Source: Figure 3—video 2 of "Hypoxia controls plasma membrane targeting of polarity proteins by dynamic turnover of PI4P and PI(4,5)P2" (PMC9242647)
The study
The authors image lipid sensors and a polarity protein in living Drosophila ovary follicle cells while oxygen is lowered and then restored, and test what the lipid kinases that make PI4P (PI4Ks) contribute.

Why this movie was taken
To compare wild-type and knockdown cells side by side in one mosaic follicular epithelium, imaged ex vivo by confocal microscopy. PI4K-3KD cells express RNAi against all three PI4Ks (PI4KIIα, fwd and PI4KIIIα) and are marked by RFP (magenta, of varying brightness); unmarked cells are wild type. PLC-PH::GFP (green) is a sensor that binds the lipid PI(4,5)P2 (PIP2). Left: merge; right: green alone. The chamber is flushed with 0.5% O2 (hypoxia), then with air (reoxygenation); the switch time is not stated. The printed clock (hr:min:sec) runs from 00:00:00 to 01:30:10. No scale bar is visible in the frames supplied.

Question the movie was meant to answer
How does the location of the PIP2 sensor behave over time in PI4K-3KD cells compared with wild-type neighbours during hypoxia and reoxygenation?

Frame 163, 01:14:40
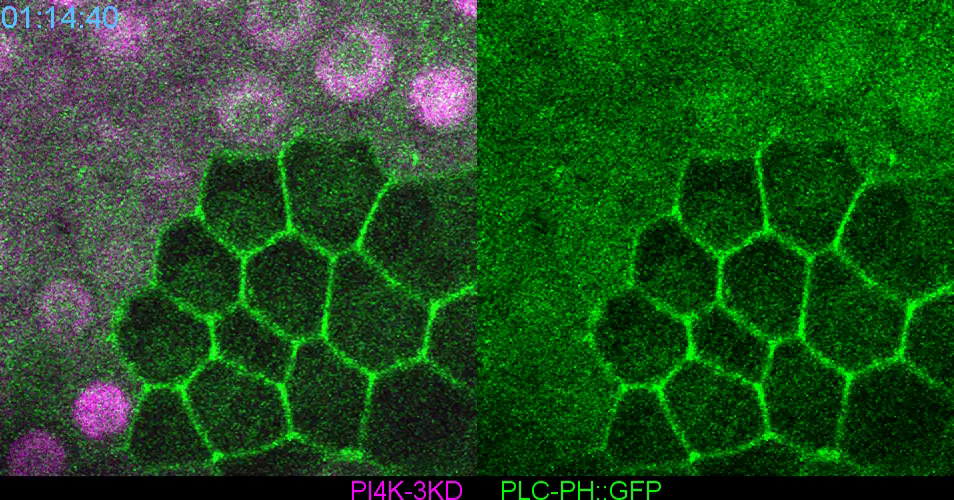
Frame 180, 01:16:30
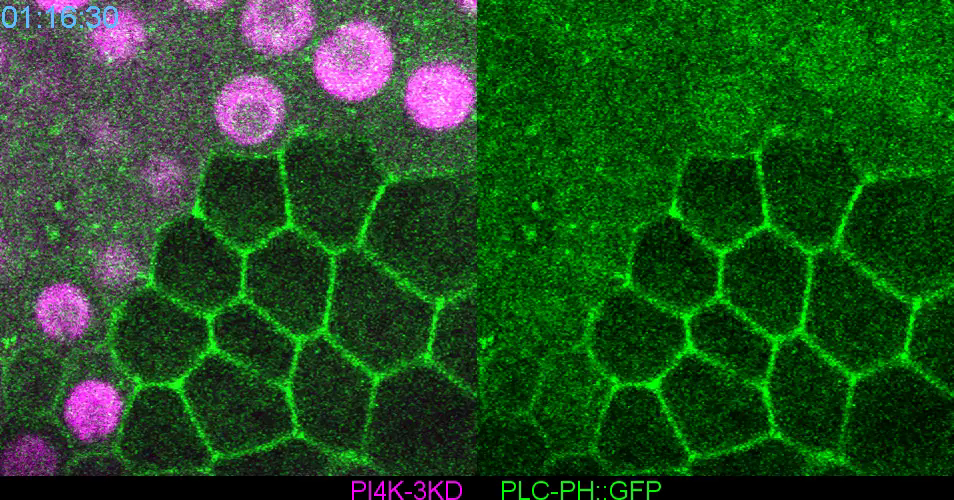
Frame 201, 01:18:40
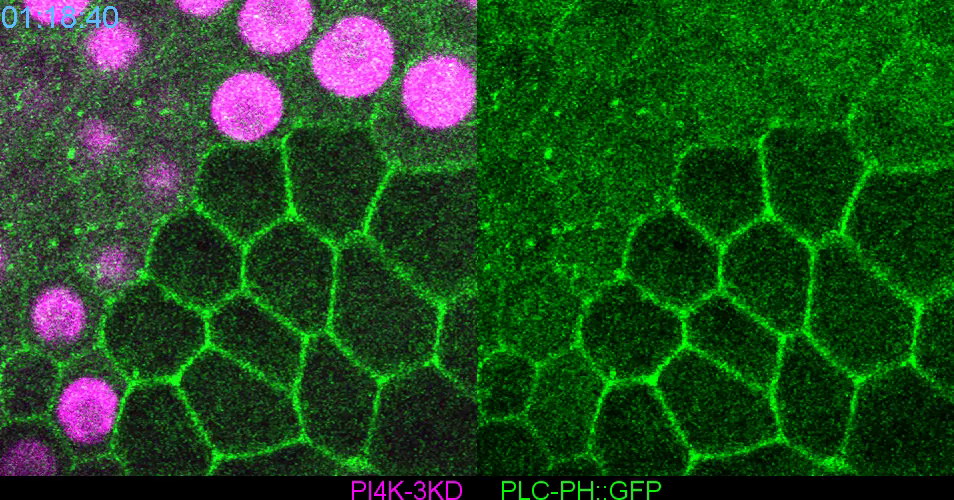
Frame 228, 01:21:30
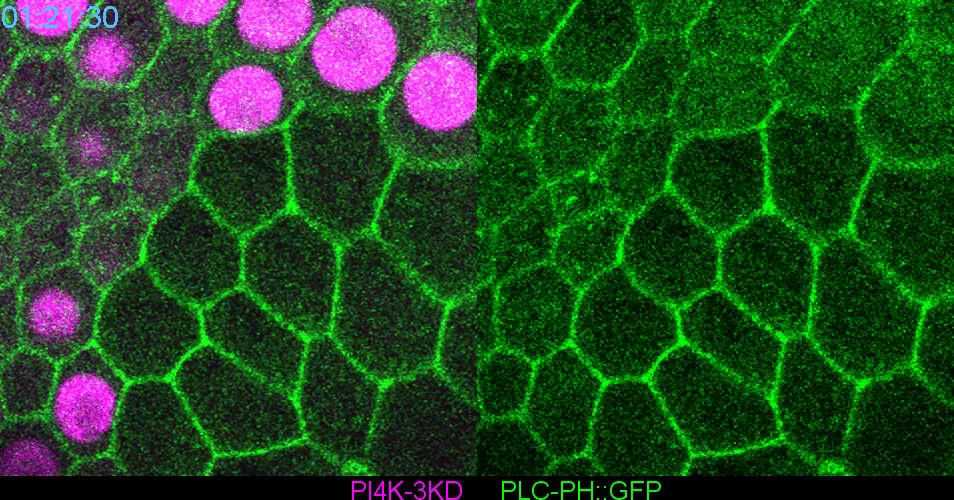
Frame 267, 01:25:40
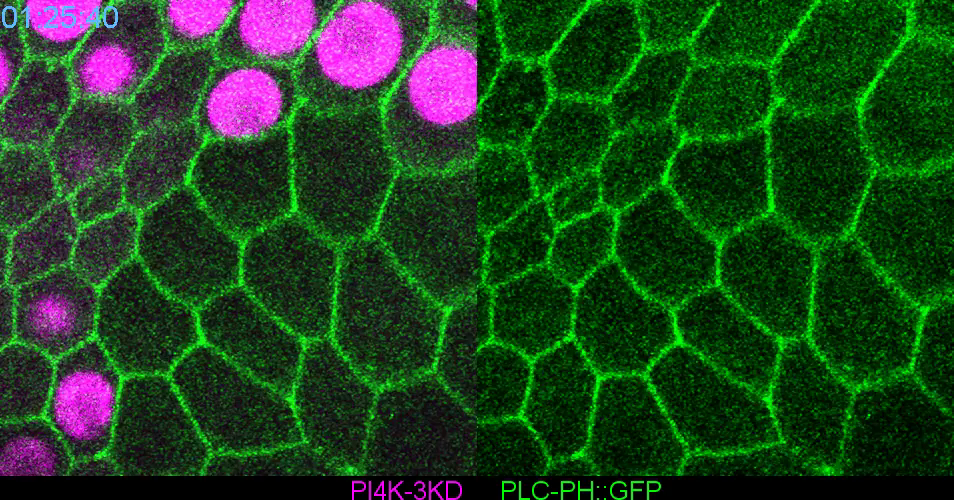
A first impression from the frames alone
Transient PLC-PH spots appear in recovering knockdown cells before continuous outlines, possibly PIP2 made on internal membranes. Seen: from about 01:15:30 bright spots appear in knockdown cells whose outlines are absent or faint. They become frequent by 01:18 to 01:21, a few remain inside cells already outlined, and they disappear by the end. Wild-type cells refill their contacts without a comparable spotted phase, and the large, RFP-bright knockdown cells show few spots. A companion movie of this knockdown with a PI4P sensor shows PI4P in internal spots at the start. Inference: when plasma-membrane PI4P is scarce, PIP5K may first use an internal PI4P pool, and vesicles may then deliver PIP2 or its precursor. Alternatives are membrane patches, folds or endocytosed membrane. If they are internal, this would be an unusual route of PIP2 recovery.

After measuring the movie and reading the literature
Lipid-sensor spots precede cell outlines after hypoxia
When oxygen returns, fly ovary cells with too little PI4-kinase briefly show bright spots of a PIP2 sensor before their outlines have fully refilled, an event the source paper already describes and explains in the same way.

The tests that would settle the mechanism cannot be run here: there is one plane, one lipid sensor per movie, no organelle marker and no binding-dead sensor. What follows separates the seen event from that untested cause.

Seen: in this clone, persistent spots of the PIP2 sensor appear after air returns in 8 of 11 small knockdown cells, 1 of 4 large RFP-bright knockdown cells, and 0 of 12 wild-type cells over the same frames. During their own earlier refilling, 1 of 12 wild-type cells has a single track. In the small cells, spots rise from under 1 per frame to 12 in frames 181-200 and fall to 0.3 at the end, while outlines go from almost none to a plateau. The spots therefore precede outlines and overlap them. They link between independent frames far more often than random points do (31 against 7.4), and injected spots are recovered at 95-100% in every area, so the wild-type gap is not blindness of the detector to spots of that height. Repeated frames were removed first.

The same event is strong in PI4KIIIα-RNAi and rbo-RNAi and only suggestive in ttc7-RNAi, one movie each. The claim extends to these movies and no further.

Inferred: PIP2 may form first on internal PI4P-bearing membranes when plasma-membrane PI4P is scarce, about 65%. In its favour, the PI4P sensor returns to internal spots in 3KD cells, and spots are in general no closer to outlines than random points. Against it, an excess lies within 4 px of outlines, 3 of 11 small cells and 3 of 4 large ones lack persistent spots though they too recover late, and apical or basal membrane is not excluded. Delivery from spots to the plasma membrane is untested; loss of spots as outlines fill would also follow from the sensor simply moving to a refilled membrane.

None of this is new. The source paper, PMC9242647, describes transient intracellular PLC-PH puncta in PI4KIIIα-RNAi cells, not seen in wild type, and in 3KD and rbo-RNAi cells. It marks them in Figures 2C and 5C, shows Lgl counterparts in Figure 4, and proposes PIP5K recruitment to PI4P puncta while calling the link to recovery unclear. Figure 3 and its supplement add no puncta counts. Literature searches found nothing closer. What remains is a count and a weak hint, from one clone, that large RFP-bright cells form fewer spots.

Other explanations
(1) Apical or basal plasma-membrane patches or folds in the plane, about 20%: for, a single plane and a within-4-px excess; against, almost none in WT refilling in the same frames' plane (1 of 12 cells). Untested without z-stacks. (2) Membrane of endocytic origin whose PIP2 is not cleared, about 25%, overlapping the main explanation: for, phosphatases may lag after energy loss; against, KD outlines were undetectable for a long time before spots appear. (3) Free sensor revealing a constant weak internal pool: against, no spots during full depletion, when free sensor is highest, so the pool must at least re-form. (4) Noise, compression, focus or bleed-through, under 3% for small KD cells: against, linking 31 versus 7.4 by chance and equal detection sensitivity in WT. For large KD cells chance is not excluded.

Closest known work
PMC9242647 (opened): the source paper and the nearest known result; same movie, same observation, same proposed mechanism. What is left as new is only a count and a small/large cell difference in one clone. No other paper was opened: Nakatsu 2012 and Dong 2016 (PIP2-positive vesicles in PI4KIIIα knockout MEFs, known here only through the source paper's citation) were not reachable under the ids I tried from memory (PMC3518224, PMC4963242). PMC8523718 (search abstract only, not opened): lipid transfer proteins and phosphatases keep PI(4,5)P2 off endosomes in C. elegans embryos; same theme, different cause, organism and no hypoxia.

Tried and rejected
A first, low-threshold detector counted vertices and noise in WT (13 to 31 per frame) and was replaced. My earlier statement that large RFP-bright cells have a real, half-strength spot phase was withdrawn: their detections do not link beyond the random maximum, so the first reader's 'few spots' stands. My earlier 'absent in WT' was narrowed: 1 of 12 WT cells has one track during refilling. The test for spots lying on contacts gave mostly chance distances, with a within-4-px excess that went against a purely internal reading. PI4P and PIP2 spots cannot be matched, since they are in different movies.

